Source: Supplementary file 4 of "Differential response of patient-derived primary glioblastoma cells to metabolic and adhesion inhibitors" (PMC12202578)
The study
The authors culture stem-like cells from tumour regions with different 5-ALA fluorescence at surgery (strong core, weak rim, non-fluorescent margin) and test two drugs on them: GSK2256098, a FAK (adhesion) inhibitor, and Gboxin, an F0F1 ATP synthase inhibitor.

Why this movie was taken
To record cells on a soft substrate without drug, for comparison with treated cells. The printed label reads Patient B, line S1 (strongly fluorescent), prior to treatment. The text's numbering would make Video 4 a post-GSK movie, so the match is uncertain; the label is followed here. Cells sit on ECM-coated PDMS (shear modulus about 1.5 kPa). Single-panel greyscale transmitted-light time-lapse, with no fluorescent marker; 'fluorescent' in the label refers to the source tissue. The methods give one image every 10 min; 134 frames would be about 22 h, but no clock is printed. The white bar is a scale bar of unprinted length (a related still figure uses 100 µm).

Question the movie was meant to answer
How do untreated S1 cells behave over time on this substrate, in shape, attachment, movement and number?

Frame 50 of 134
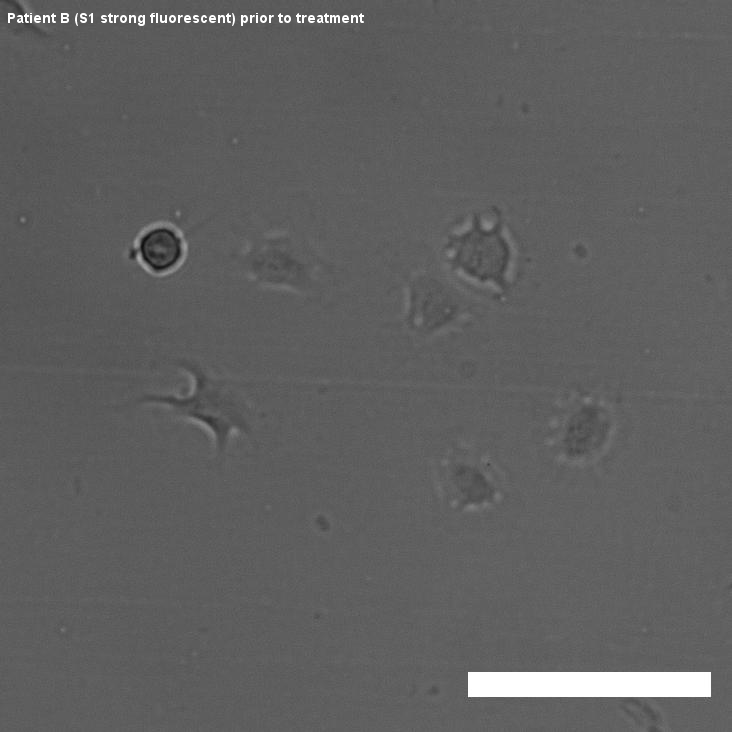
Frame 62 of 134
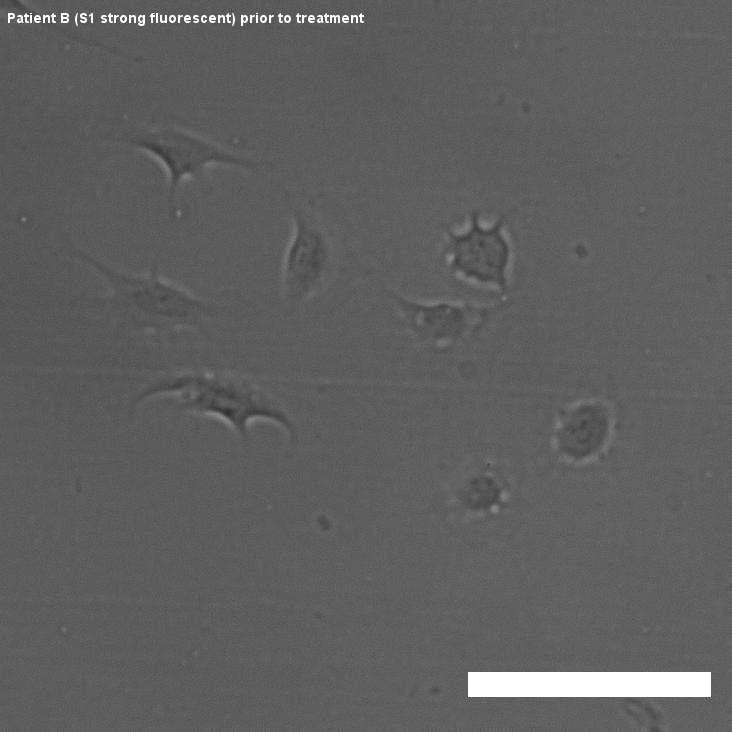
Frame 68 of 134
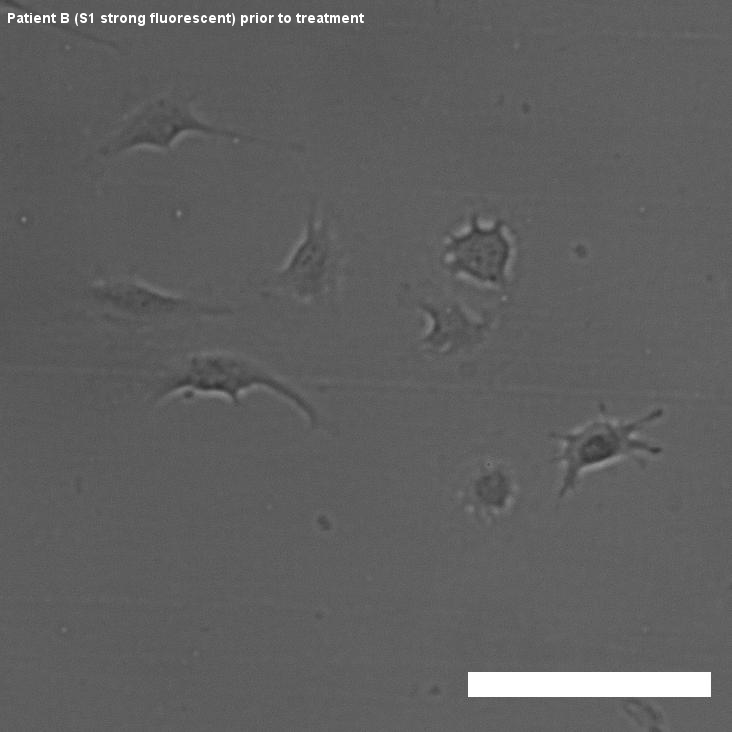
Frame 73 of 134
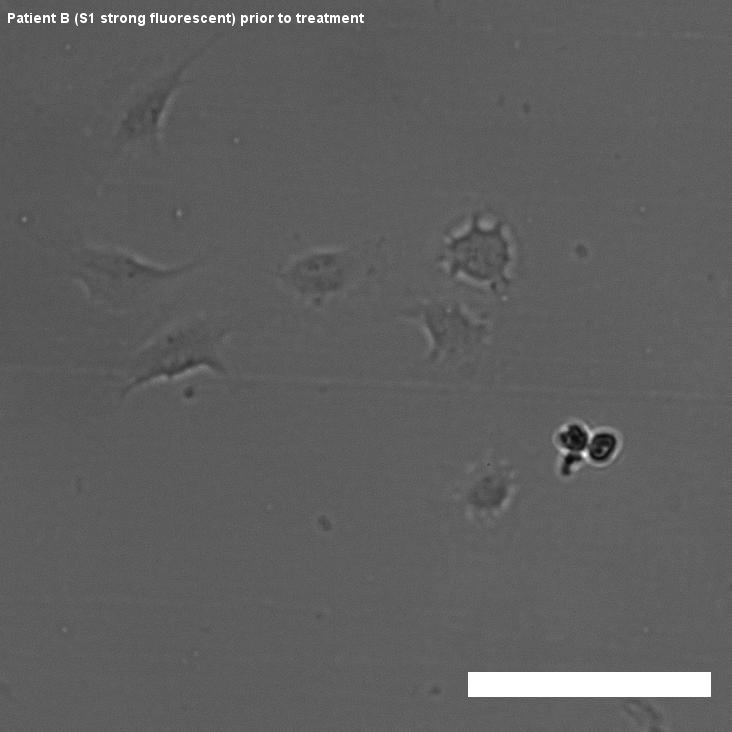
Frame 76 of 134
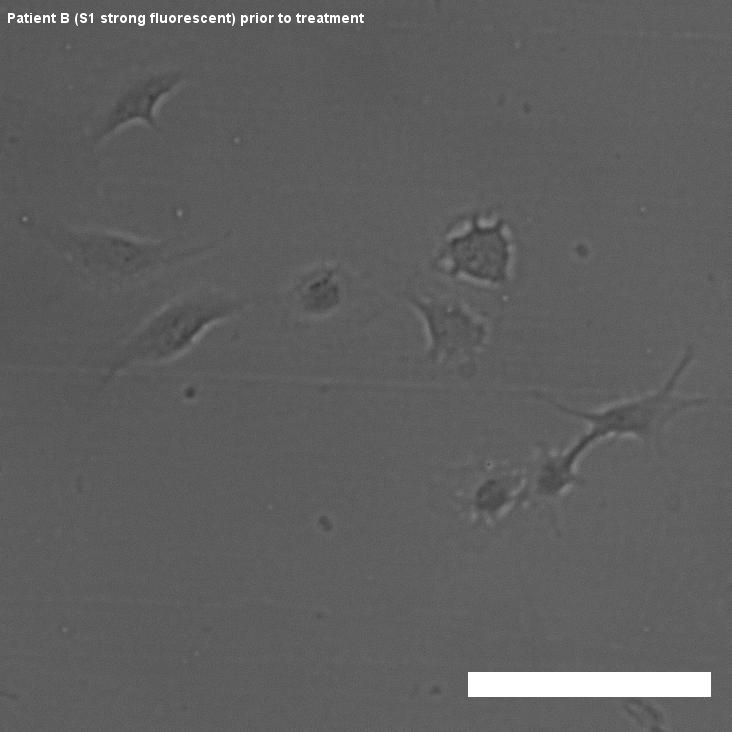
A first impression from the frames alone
Daughters of slow mothers travel farther than their mothers did. Seen: the left, rightmost and knobbed cells moved little before rounding, while their daughters separate quickly and several travel more than a body length. The knobbed cell is the sharpest case: stationary for about 17 h, then both daughters move away while its flat neighbour stays. Inference: mitosis may erase stable adhesions and release the cell; alternatively, sisters push or pull each other apart, or have less adhesion simply because they are small. The middle cell became mobile without dividing, so division is not required. Three families cannot settle it.

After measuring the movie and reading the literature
Newborn tumour cells quickly move apart
In this untreated brain-tumour movie, sister cells moved apart soon after all three divisions and five of six soon outran their mothers, but all four undivided neighbours also moved more as time went on, so a lasting release by division is not shown.

The lasting-release idea did not pass the test that could be run. All four undivided cells also moved more in the second half of the movie, by about two- to four-fold at the 20-frame scale. Once the first two hours after division are left out, three of six daughters gain no more over their mothers than undivided cells gain over the same windows, and three lie only just above. Adhesion was not imaged, so the mechanism is untested.

What is seen is narrower. Three cells round up and divide, with daughters separating near frames 55, 74 and 111. The knobbed mother is truly anchored: over 16.7 h its centre ends 5.7 px from its start and never strays more than 21 px, against a diameter near 96 px. The right mother is slow. The left is not: it moves 83 px in 8 h, the same net rate as its lower daughter. Two of three mothers therefore fit the first reader's description. Five of six daughters end more than a body length from their birthplace, and five of six move further in their first 20 frames or so than their mother ever did in such a window. Only two of six, however, outrun every undivided cell at that time. Drift is about 9 px and does not explain this.

Sisters flatten, protrude and part while joined by a thin strand. Early displacements are opposed in two of three families. Steps then fall within two to three hours in five of six daughters, one of them clipped by the frame edge; one does not slow. In the untreated W movie the one family separates in the same way, but neither daughter shows a sustained fall in step, and its mother was seen too briefly to compare. In N1 both tracked mothers already moved. The slow-mother comparison therefore repeats in none of the five other movies.

The paper counts divisions and gives line-level migration slopes; the passages read and all three figures contain no mother–daughter comparison, and its supplementary figures were not available. Early dispersal itself is known: newborn dermal cells move fast for about three hours and then quieten, and dividing fibroblasts pull on soft silicone as daughters part. Adhesions are dismantled before mitosis. What remains is a small glioblastoma example of known behaviour. A decisive test would track many families with undivided cells matched for time and density, with an adhesion marker.

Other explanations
1. Mitosis lastingly frees a stuck cell: about 12%. Tests needed: gain after the burst against undivided cells, adhesion imaging, rounding without division. Only the first could be run. Leaving out the first 12 frames (8 for K), lag-6 gains over the mother are L 1.3 and 2.1, R 1.9 and 2.1, K 1.5 and 2.3; undivided cells over the same windows gain 1.4–1.9, 1.4–2.1 and 0.8–2.1. Three of 6 (L2, R2, K2) lie just above the undivided range, 3 do not, and K has too few frames. For: K's anchored 16.7 h. Against: M and A became more mobile undivided; R2 ends 61 px from its birthplace.
2. Time in culture or recording alone: about 15% as the whole explanation, about 80% as a contributor. For: 4 of 4 undivided cells accelerate; K itself crept up before division (lag-6 RMS 3→7→10 px). Against: separation follows each of three different division times.
3. Geometry and small size: not excluded for the first hour. Daughter median areas 3,320–5,214 px², mothers 5,809–7,236 px²; but small undivided B and F (about 4,700–4,900 px²) are slow.
4. Drift or tracking artefact: under 5% for the separation, more for fine step sizes; jitter is at most about 5–6 px per 3 frames.

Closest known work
Nearest: PMC10553821 (passages opened). Newborn mesenchymal cells in embryonic mouse and chicken skin separate at cytokinesis, move fast and persistently for about 180 min, then behave like non-dividing cells. Same: early dispersal, approximate duration. Differs: embryonic dermis and large samples. Left as new: only the setting, three families of one glioblastoma line on soft PDMS plus one W family.
PMC9730121 (passages opened): review citing Burton & Taylor 1997 (daughters pull on compliant silicone while moving apart and respreading) and Lafaurie-Janvore 2013. Differs: other cells, forces measured.
PMC6122981 (passages opened): adhesion area rises G1 to S, falls in G2, is dismantled before mitosis; no daughter motility.
PMC7927118 (passages opened): tool for mother–daughter comparison; no matching result in the passages returned.
PMC7415261 (keyword search only): parent GBM adhesion–migration study; no lineage passage returned.
PMC9106588, PMC10104879 (abstracts only): adhesion loss at mitotic entry.

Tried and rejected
Whole-region phase correlation gave an outlier at frame 31 and the first debris templates were misplaced; one correctly placed particle matched at 0.96 or better at every frame printed; a second faded to 0.33 and was not used. Lasting gain after the burst could not be separated from undivided cells. L1 is cut by the top edge or label late, R1 by the right edge from about frame 83, L2 by the left edge, so their late steps and areas are less reliable. N1 daughters were not used quantitatively: short tracks, one near the edge, jitter from repeated rounding. By eye, an upper N1 cell rounds and flattens repeatedly without dividing and stays in the same neighbourhood, a hint against rounding alone releasing cells; it was not tracked and is another line. Adhesion imaging, sister ablation and density matching cannot be done with these files.

